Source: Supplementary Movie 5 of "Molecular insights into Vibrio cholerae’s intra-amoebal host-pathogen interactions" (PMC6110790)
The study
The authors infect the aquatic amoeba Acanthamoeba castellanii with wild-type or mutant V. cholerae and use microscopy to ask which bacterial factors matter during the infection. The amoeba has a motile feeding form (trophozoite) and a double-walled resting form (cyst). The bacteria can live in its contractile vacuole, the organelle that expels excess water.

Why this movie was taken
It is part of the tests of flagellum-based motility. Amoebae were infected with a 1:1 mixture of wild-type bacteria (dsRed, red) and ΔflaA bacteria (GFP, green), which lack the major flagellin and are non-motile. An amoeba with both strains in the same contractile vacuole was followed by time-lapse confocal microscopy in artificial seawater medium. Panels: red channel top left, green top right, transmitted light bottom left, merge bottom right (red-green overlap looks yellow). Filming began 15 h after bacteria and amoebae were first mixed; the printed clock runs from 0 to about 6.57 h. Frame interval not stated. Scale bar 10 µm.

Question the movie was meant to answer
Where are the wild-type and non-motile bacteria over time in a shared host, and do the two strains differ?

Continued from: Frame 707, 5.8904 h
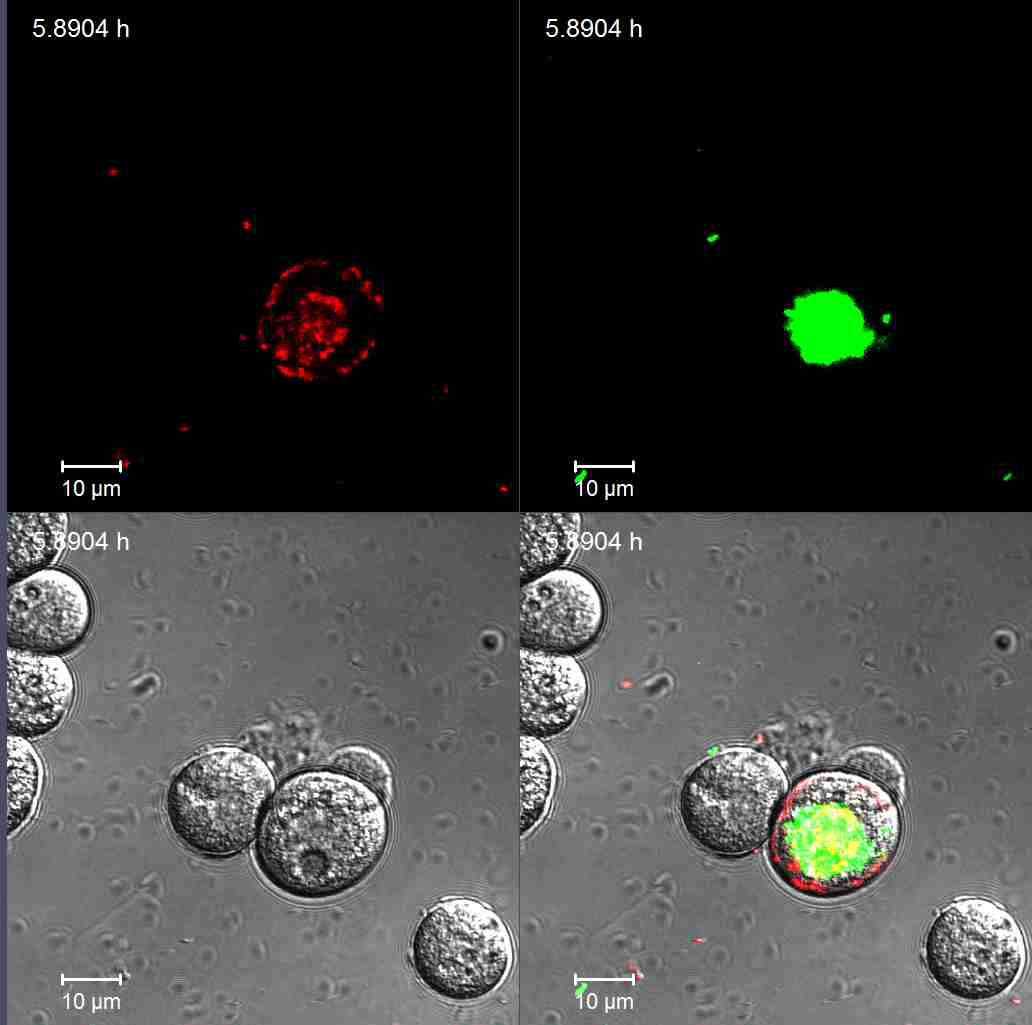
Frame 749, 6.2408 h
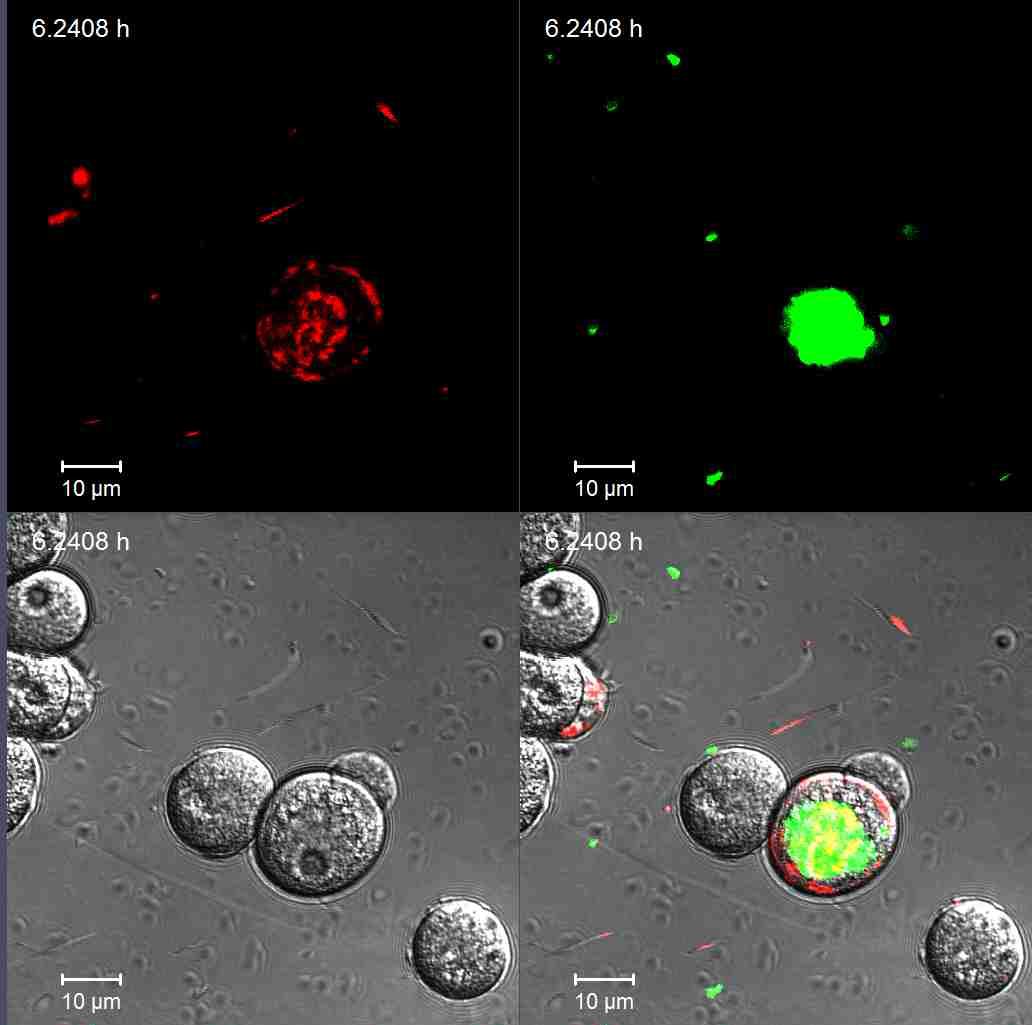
The split between the strains holds. dsRed wild type lines the host's edge, while ΔflaA stays in a central mass that keeps its outline and flank bulge. The mass still widens, from about 13.3 to 13.8 µm over 21 minutes, roughly 8% more area and near its earlier pace, so slow mutant growth or loosening probably continues. The wild-type ring breaks and re-forms in different patches, which probably means these bacteria still move along the boundary rather than being fixed in a wall. dsRed also still overlaps the ΔflaA mass. The host keeps its outline and small fluid vacuole, releases no bacteria and shows no clear double wall.

The visiting trophozoite leaves the host unbreached and crawls to a distant group of round amoebae within about 17 minutes. One ΔflaA cell on the adjacent round amoeba stays put as it passes, so its attachment can resist such contact. By the end, a crescent-shaped cell there, perhaps the same trophozoite, carries dsRed-rich compartments without obvious GFP.

Outside, several dsRed cells leave streaks about 4 to 8 µm long, consistent with swimming, while ΔflaA stays compact.

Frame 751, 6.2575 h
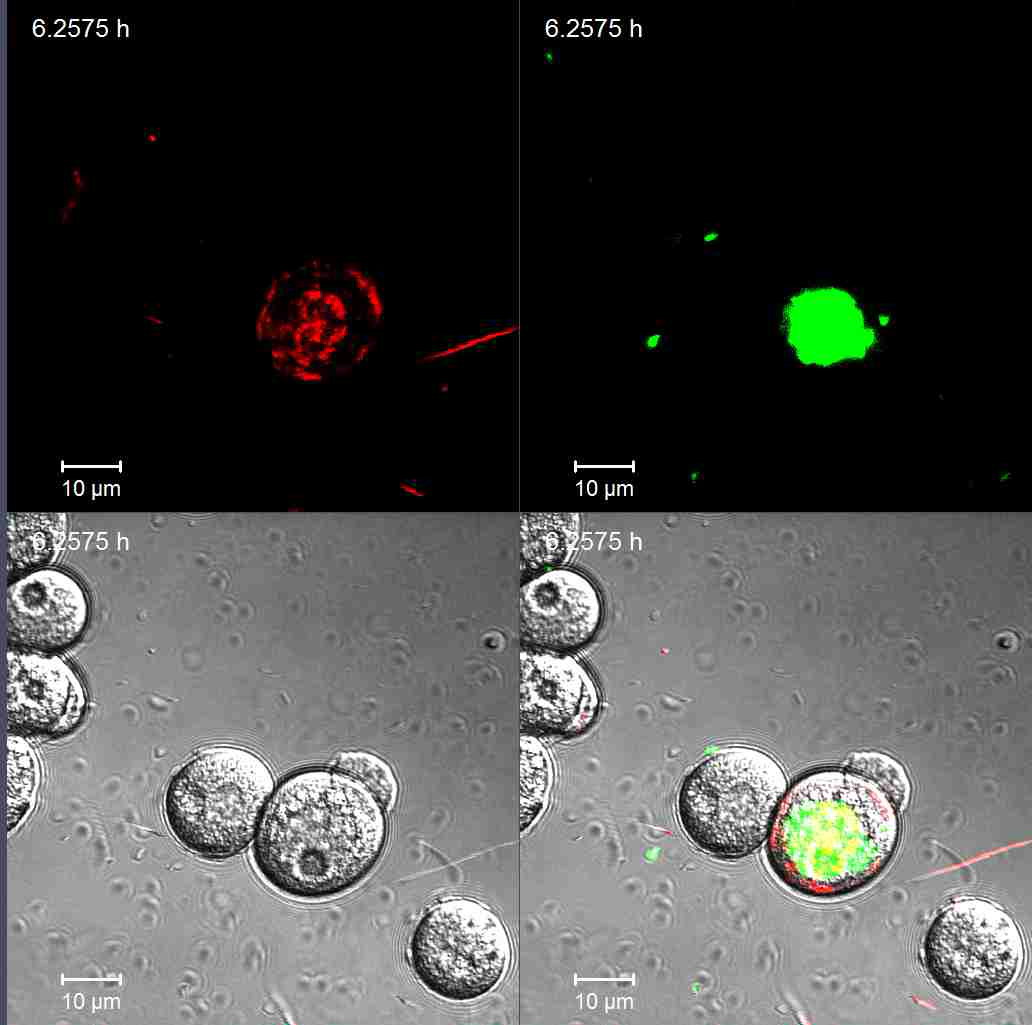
The host does not visibly change over this minute. The ΔflaA mass keeps its size and even its small flank bulge, as expected if these non-motile cells are packed together or still held by vacuole remnants. Most dsRed wild-type patches, in the peripheral ring and over the mass, also stay in place with small local rearrangements. The wild type inside is therefore probably confined or slow on this timescale, which tempers my idea that it moves freely along the boundary.

Outside, by contrast, a dsRed cell leaves a streak at least 15 µm long, consistent with fast swimming, although scan timing affects its length. The flagellum thus seems usable in open medium, while crowding probably limits it in the host.

The crescent-shaped amoeba in the distant group pulls its spiny margin in by about 2 µm and presses against its round neighbour. Its dsRed compartments dim sharply, probably because they leave the focal plane as it changes shape; rapid killing is unlikely.

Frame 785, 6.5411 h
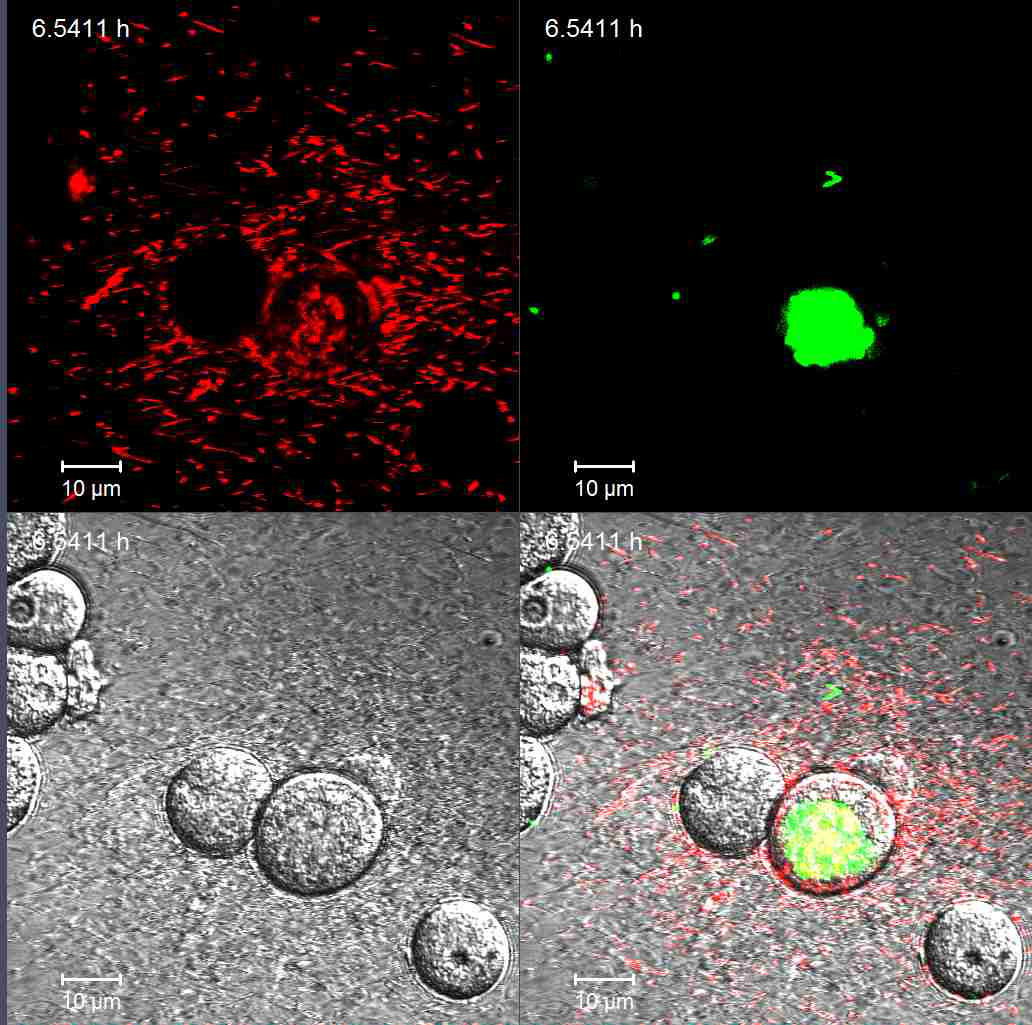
Wild type floods the medium, while ΔflaA stays packed inside the host. Over about three minutes, after a slight rise outside, dsRed cells go from a scattered few to more than 200 in this plane, many as streaks that fit fast swimming. They are densest around the infected host and thin out with distance, and the cloud's centre falls within the host's outline, so the host is the likely source, through a breach in its plasma membrane. The study labels this passage cyst lysis.

Just beforehand the peripheral dsRed ring had become almost continuous. During the flood the ring turns patchy and blurred, but the dense cloud overlies it, and no loss of dsRed from the host can be measured: the pattern over its centre is unchanged in brightness. No opening is visible and the host keeps its round outline, so the release may be partial or above this plane, and lysis of another amoeba out of focus remains possible. The host's clear vacuole had already vanished by 6.41 h, perhaps expelled or out of focus.

The ΔflaA mass stays near 14 µm with the same shape, and few ΔflaA cells appear outside. Motility thus probably governs exit from the host as well as from the vacuole, although clumping or vacuole remnants could also retain the mutant.

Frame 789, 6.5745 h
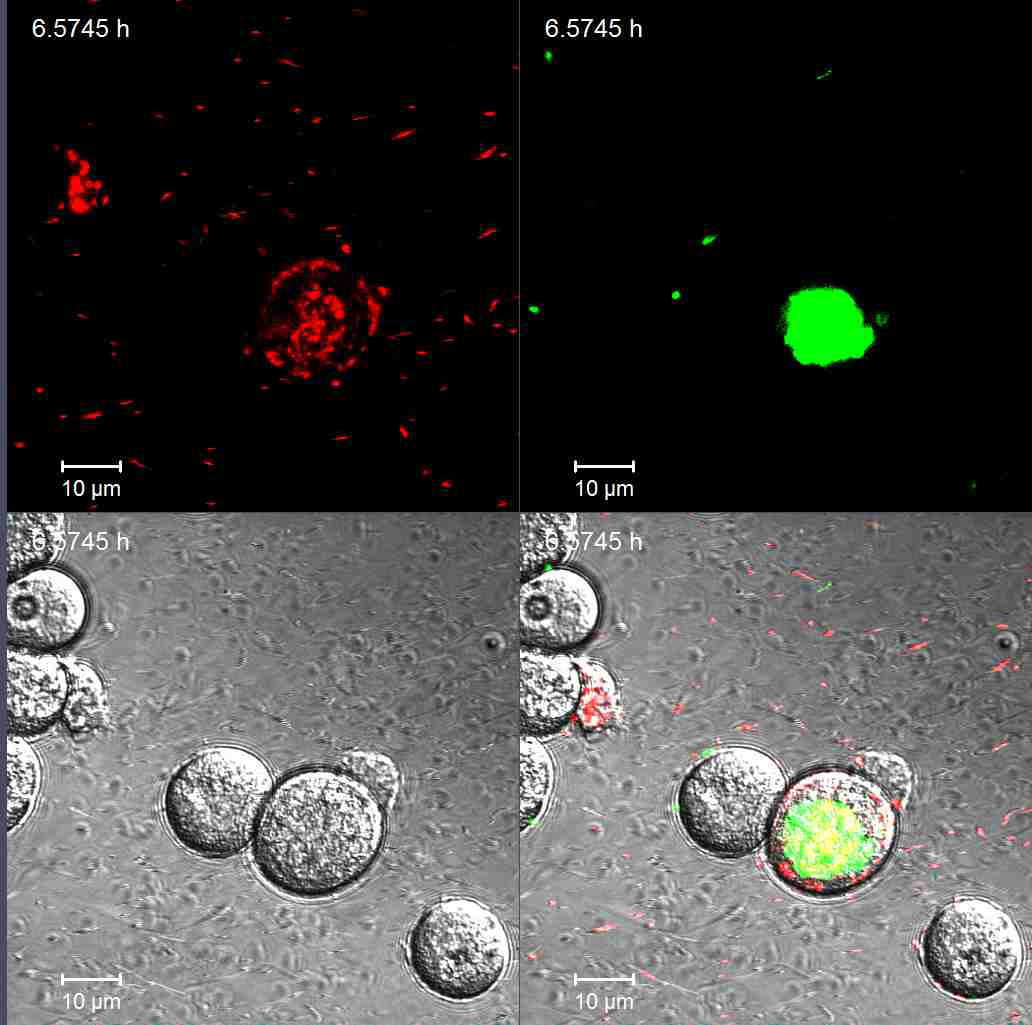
The wild-type burst ends almost as quickly as it began: within two minutes the dsRed cells in this plane fall from more than 200 to about 40, many still streaked. *V. cholerae* swims fast, averaging about 94 µm/s in buffer in one strain [PMC8478464], so cells could leave this roughly 85 µm field in seconds. The cloud therefore probably needed continued supply, which has now largely stopped.

The host still keeps a broken but sharp peripheral dsRed ring and central dsRed patches, about as bright as before the flood. Such a complete interior is unexpected if the whole cell had lysed. Partial release through a brief or resealed breach, perhaps outside this plane, remains possible, but so does lysis of an unseen amoeba nearby. The central wild-type patches keep their arrangement throughout, so those cells are probably trapped among ΔflaA. The host stays round, with no clear double wall.

The ΔflaA mass is unchanged, and few ΔflaA cells appear outside. The movie ends with the strains separated inside the shared host, best explained by motility-dependent escape from the vacuole; the final exit from the host is less certain.

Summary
*V. cholerae* uses the amoeba's contractile vacuole as a shelter, and leaving it appears to depend partly on swimming. At 0 h, wild type and ΔflaA shared one vacuole about 11 µm wide in a crawling trophozoite. Small mixed vesicles came and went beside it, probably through host membrane traffic. By 1.20 h the host had rounded up, probably toward encystment, although no clear double wall ever appeared. The vacuole survived this, kept both strains and narrowed to about 9 µm by 3.44 h. It then widened to about 10.5 µm by 3.87 h, and within the next minute wild type began spilling into the cytoplasm, reaching the host's periphery about two minutes later; the study calls this vacuole rupture. ΔflaA stayed in a central mass that kept widening, to about 14 µm. By 5.89 h wild type also lined the host's edge. Around 6.54 h more than 200 wild-type cells briefly filled this plane of the medium, falling to about 40 by 6.57 h, while the host kept its outline.

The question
The movie answers partly: location is clear, cause less so. Both strains occupied the same vacuole until 3.87 h (0, 0.7676 and 2.6031 h). Afterwards wild type reached the host's periphery, with some still overlapping the centre, while ΔflaA remained central (4.2217, 5.8904 and 6.5745 h). Flagellar motility best explains this, because cytoplasmic flow should have carried both strains. The study's single-strain movies agree: in a vacuole, wild-type contents rearrange within two seconds, ΔflaA stays fixed, and ΔpomB, which also lacks motility but should keep its flagellum, moves little. However, this is one host without a marker swap or complemented mutant, saturated signals prevent counting, and ΔflaA clumping or vacuole remnants could contribute. Exit from the host is uncertain: the flood at 6.5411 h centred on the host, and the study labels it cyst lysis, but no breach was visible and the dsRed inside showed no measurable loss.

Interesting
1. The vacuole swelled and its dsRed became uniform in the minutes before wild type escaped. Water entry may loosen packed bacteria and strain the membrane. Confidence is low to moderate, since focus and saturation could mimic this. Test with a vacuole-membrane marker, a fluid dye, z-stacks and altered osmolarity.

2. Escaped wild type formed a patchy ring at the host's edge. Swimmers may collect at the plasma membrane, be crowded outward by granular cytoplasm, or become trapped under a forming wall. The ring is clear; its cause is not. Test with membrane and cellulose stains, fast tracking, and the paralysed ΔpomB mutant mixed with wild type in one host.

3. The extracellular flood rose and fell within minutes without visible host collapse or loss of dsRed from the host. The host may release bacteria through a brief breach, or an unseen amoeba may have lysed. The flood is certain, its source only moderately likely. Test with photoconverted intracellular bacteria, an impermeant dye and wider, faster three-dimensional imaging.

